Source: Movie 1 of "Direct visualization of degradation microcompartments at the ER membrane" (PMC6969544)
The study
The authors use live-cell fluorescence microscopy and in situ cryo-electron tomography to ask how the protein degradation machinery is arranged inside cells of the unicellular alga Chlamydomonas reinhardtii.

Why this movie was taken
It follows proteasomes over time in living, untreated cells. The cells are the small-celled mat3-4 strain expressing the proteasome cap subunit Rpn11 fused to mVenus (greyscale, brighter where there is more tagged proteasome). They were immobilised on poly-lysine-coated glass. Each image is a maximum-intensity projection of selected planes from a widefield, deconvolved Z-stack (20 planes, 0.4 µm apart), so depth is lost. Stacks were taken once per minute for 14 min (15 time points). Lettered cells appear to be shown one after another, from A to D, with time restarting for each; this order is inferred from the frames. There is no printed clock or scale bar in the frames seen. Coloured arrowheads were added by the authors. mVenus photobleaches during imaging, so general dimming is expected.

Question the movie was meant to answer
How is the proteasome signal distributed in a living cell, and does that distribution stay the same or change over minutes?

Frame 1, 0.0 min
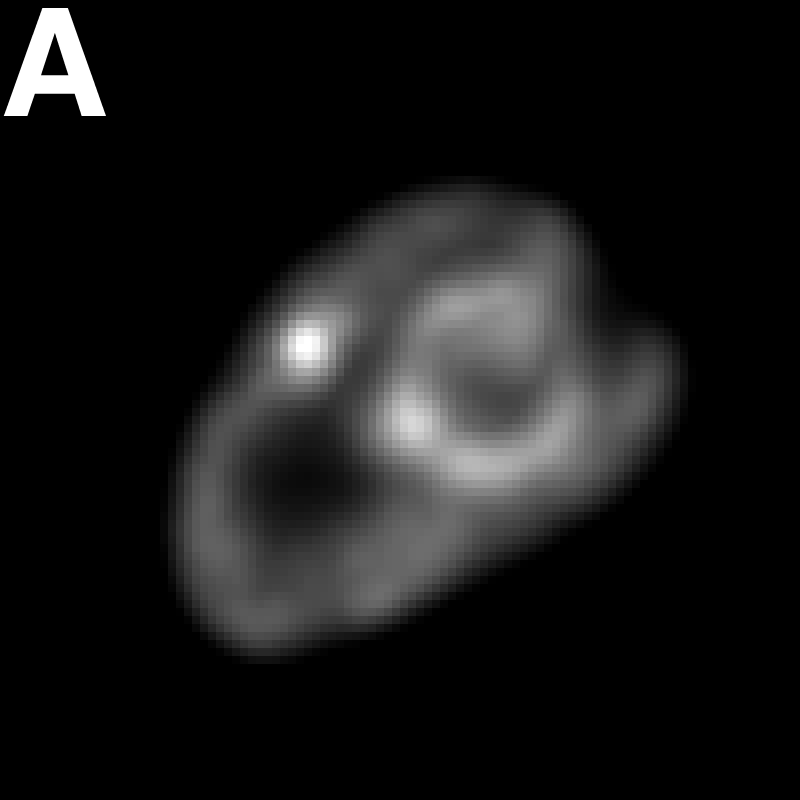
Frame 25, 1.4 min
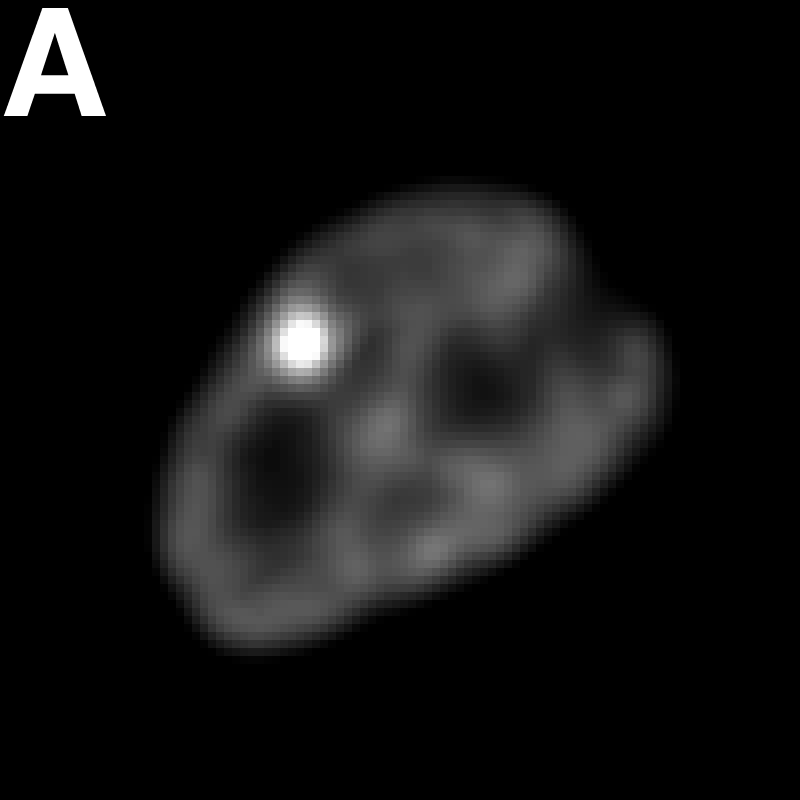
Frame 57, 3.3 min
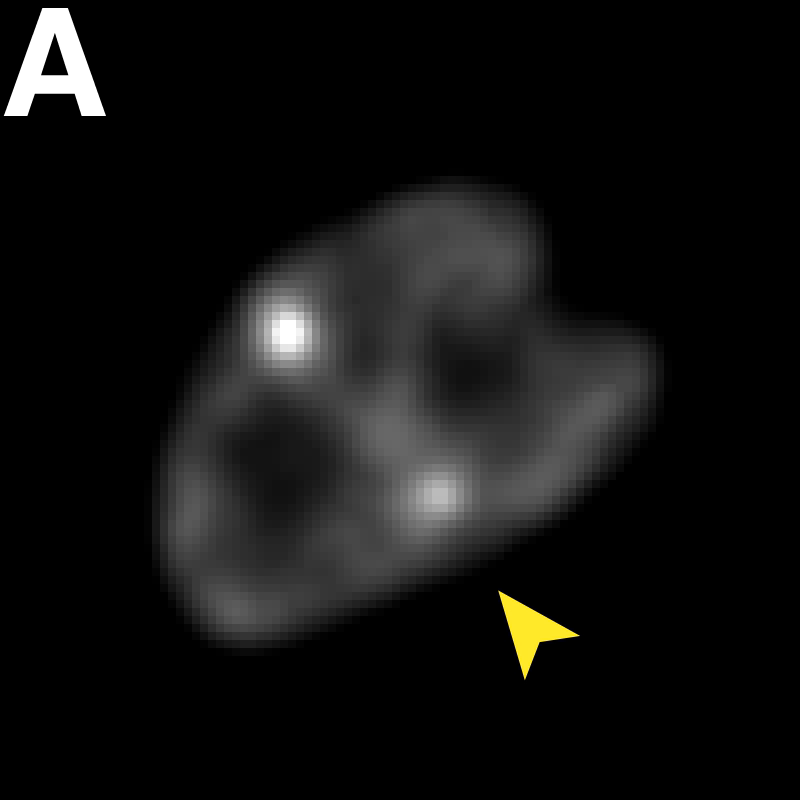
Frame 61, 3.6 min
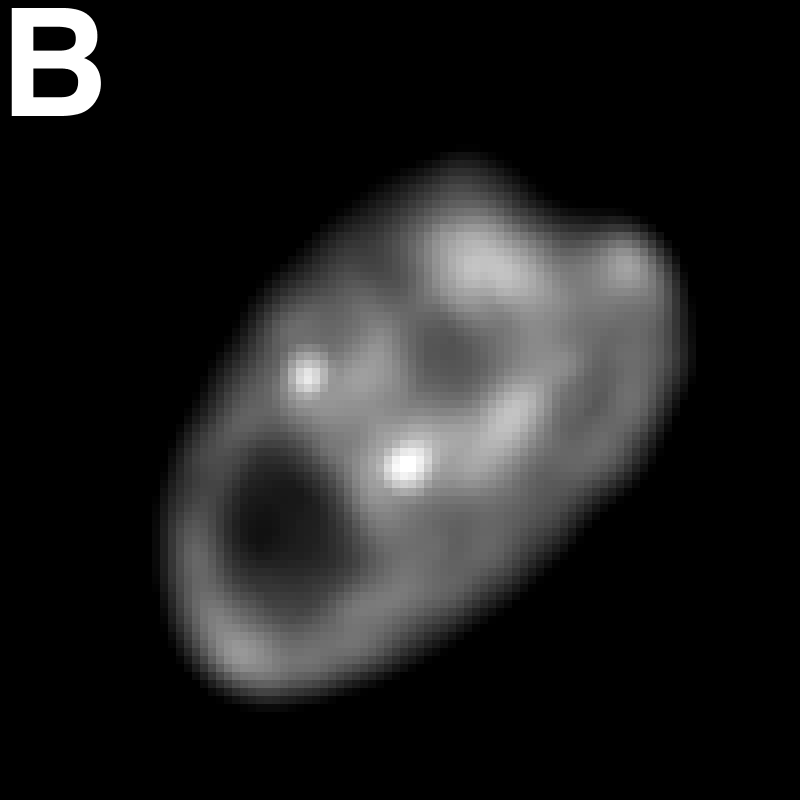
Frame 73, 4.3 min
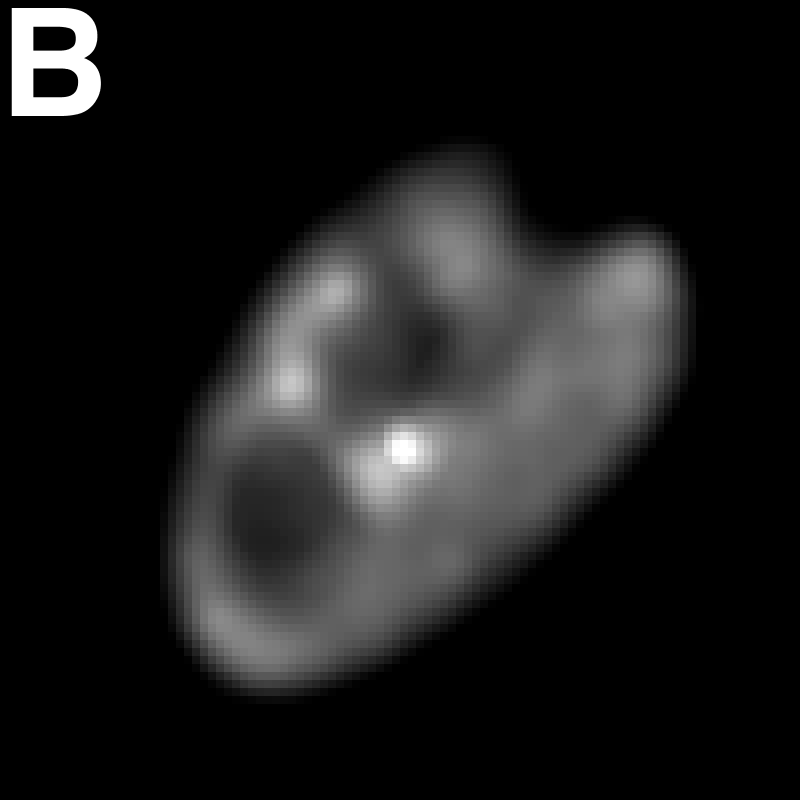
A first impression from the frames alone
Proteasomes leave a thick perinuclear zone within the first few stacks in every cell. Seen: each series starts with a bright ring or patches around a dark centre. These fall toward cytosolic level within about two to four stacks, while foci remain or form. In cell C the peripheral cytosol even looks brighter at 7.6 than at 7.1 min as the ring falls, which bleaching alone would not do, although display rescaling could. The ring is broad, so it may include nucleoplasm around the nucleolus as well as pore-tethered proteasomes. Known: yeast and plant proteasomes can move from nucleus to cytosolic granules under energy or carbon limitation. Inference: excitation light, mounting or changed metabolism may trigger rapid release or nuclear export, so the 'untreated' state would already be changing. Common focus drift is the main rival.

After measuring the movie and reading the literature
Nuclear proteasome ring fades within minutes of imaging
In all ten filmed algal cells the bright zone of tagged proteasomes around the nucleus dims within four minutes while most bright spots do not, and whether this is bleaching of the tag over a steady chloroplast glow or proteasomes truly leaving the nucleus cannot be settled from these movies, though bleaching is the likelier cause.

What cannot be tested comes first: these movies have no untagged strain, no change of light dose and no dark wait. The fading can be measured, its cause cannot.

Proteasomes in this strain start out concentrated around the nucleus. The first reader saw that zone fade in every cell, and this is correct in 11 of 11 series measured. The median ring-to-periphery ratio falls from about 2.1 to 1.4 at 2 min, 1.2 at 4 min and 0.9 at 14 min. With no floor assumed, the ring zone stands at 0.35-0.68 of its start by 4 min in 10 of 10 lettered cells. The starting value fits the paper's 2.4-fold enrichment.

The interpretation, that proteasomes leave, is open. The outer 'cytosol' is largely chloroplast in all eight cells shown with a chlorophyll overlay. Chloroplasts of other plants glow in a yellow channel, and this glow can grow under blue light. A bleaching tag on the nucleus, set against such a background, would give this pattern. The brightening of the periphery that impressed the first reader is clear in cell C only, 1 of 10. The zone just outside the ring, where departing proteasomes might first appear, also rises only there.

The strongest result against simple bleaching is that most puncta do not fade with the ring. At 4 min, 16 of 20 tracked peaks in nine cells kept at least 0.77 of their contrast; four fell, to 0.28-0.76. Several others dipped at single time points. If bleaching emptied the ring, six tracked puncta must have gained about 1.2-7 times more proteasome, depending on the floor. The paper does report puncta assembling, often beside the envelope. Transfer from rim to puncta would look the same. Clipping, merged tracks and a tracker that favours bright peaks all weaken this test.

Focus drift is unlikely in ten of eleven series: autofocus was used, outlines hold and the nuclear hole darkens. Cell 2F shrinks by 14% and dims everywhere, so drift is not excluded there.

The paper prints the fading in Figures S3 and S4 without describing it and speaks of photobleaching. Yeast papers describe nuclear exit on starvation; a review calls nuclear export of proteasomes unexplored. My searches found no light-triggered exit in algae.

Judgement: ring loss is real in every series here. Bleaching over a chloroplast glow is the likeliest cause (about 0.5), genuine loss from the rim next (about 0.3).

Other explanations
1. Real selective loss of proteasomes from the rim or nucleus, set off by imaging light, perhaps into puncta: about 0.3. FOR: ring down in 10 of 10 lettered cells while 16 of 20 puncta hold; new puncta 'often appeared to assemble adjacent to the nuclear envelope'; radial maximum moves outward in several cells. AGAINST: mid-zone gain in 1 of 10 cells; non-punctate gain only 0-24% of loss at 4 min; the one clear gain, 1C, overlaps chloroplast. Projections do not conserve signal, so mass balance is weak. Untested: light dependence, envelope marker, full stacks.

2. Different photostability or a reversible dark state of mVenus in ring and puncta, or puncta light that is partly autofluorescence: about 0.1. It would explain persistence without recruitment; no dark wait or untagged strain tests it.

3. Common focus drift or changing slice selection: about 0.07. FOR: projections use only slices containing puncta; cell 2F changes area by 14% and dims everywhere, and 2B is only partly better. AGAINST: infrared autofocus; stable outline in 10 of 11 series; hole retained and darker; same direction in 11 of 11.

4. Display scaling or nonlinear deconvolution as sole cause: about 0.03. Global gain cannot change ring/periphery or ring/punctum ratios; clipping to zero in 1C can distort weak regions.

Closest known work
Nearest: PMC6969544 (opened, the source): same cells; fade is printed in S3/S4 and dimming is called photobleaching. What is left as new: the ring's time course, and that most puncta do not share it.

PMC4814121 (opened): plant chloroplast autofluorescence in the yellow window (520-561 nm), with short-wavelength emission rising after 488-nm light. Same likely background; different organisms and illumination.

PMC6886873 (opened, passages): carbon-starved yeast move proteasomes from nucleus to cytoplasmic granules; return on refeeding takes minutes. Similar compartments; trigger is starvation.

PMC6532418 (opened, passages): review; proteasomes crowd the nuclear envelope in Chlamydomonas, and nuclear export of proteasomes is called unexplored.

PMC11911490 (opened, passages): review of proteasome movement under metabolic change; no light-triggered exit in the passages read.

PMC11920827 and PMC7718758 (abstracts only): yeast condensates touching the nuclear periphery on refeeding; excitation light perturbing yeast by cumulative dose.

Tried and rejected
- A check used a wider cytosol zone and a looser centre search and stopped with an error at 2D; redone in a check, same trend.
- General brightening of the periphery: rejected, clear in 1 of 10 cells.
- Clipping as the reason puncta seem stable: tested with spot shoulders, which are less clipped though up to 46% clipped in some stacks; persistence remained in 16 of 20.
- Uniform bleaching with no floor and no recruitment: does not fit the flat periphery or puncta.
- Focus drift as a common cause: not supported in 10 of 11 series; 2F is not cleared.
- Early puncta tracking failed in 2C and lost one 2B spot for a stack; 2C and 2E tracks also merge in a check.
- A search for the earlier nuclear-pore tethering paper did not return it.

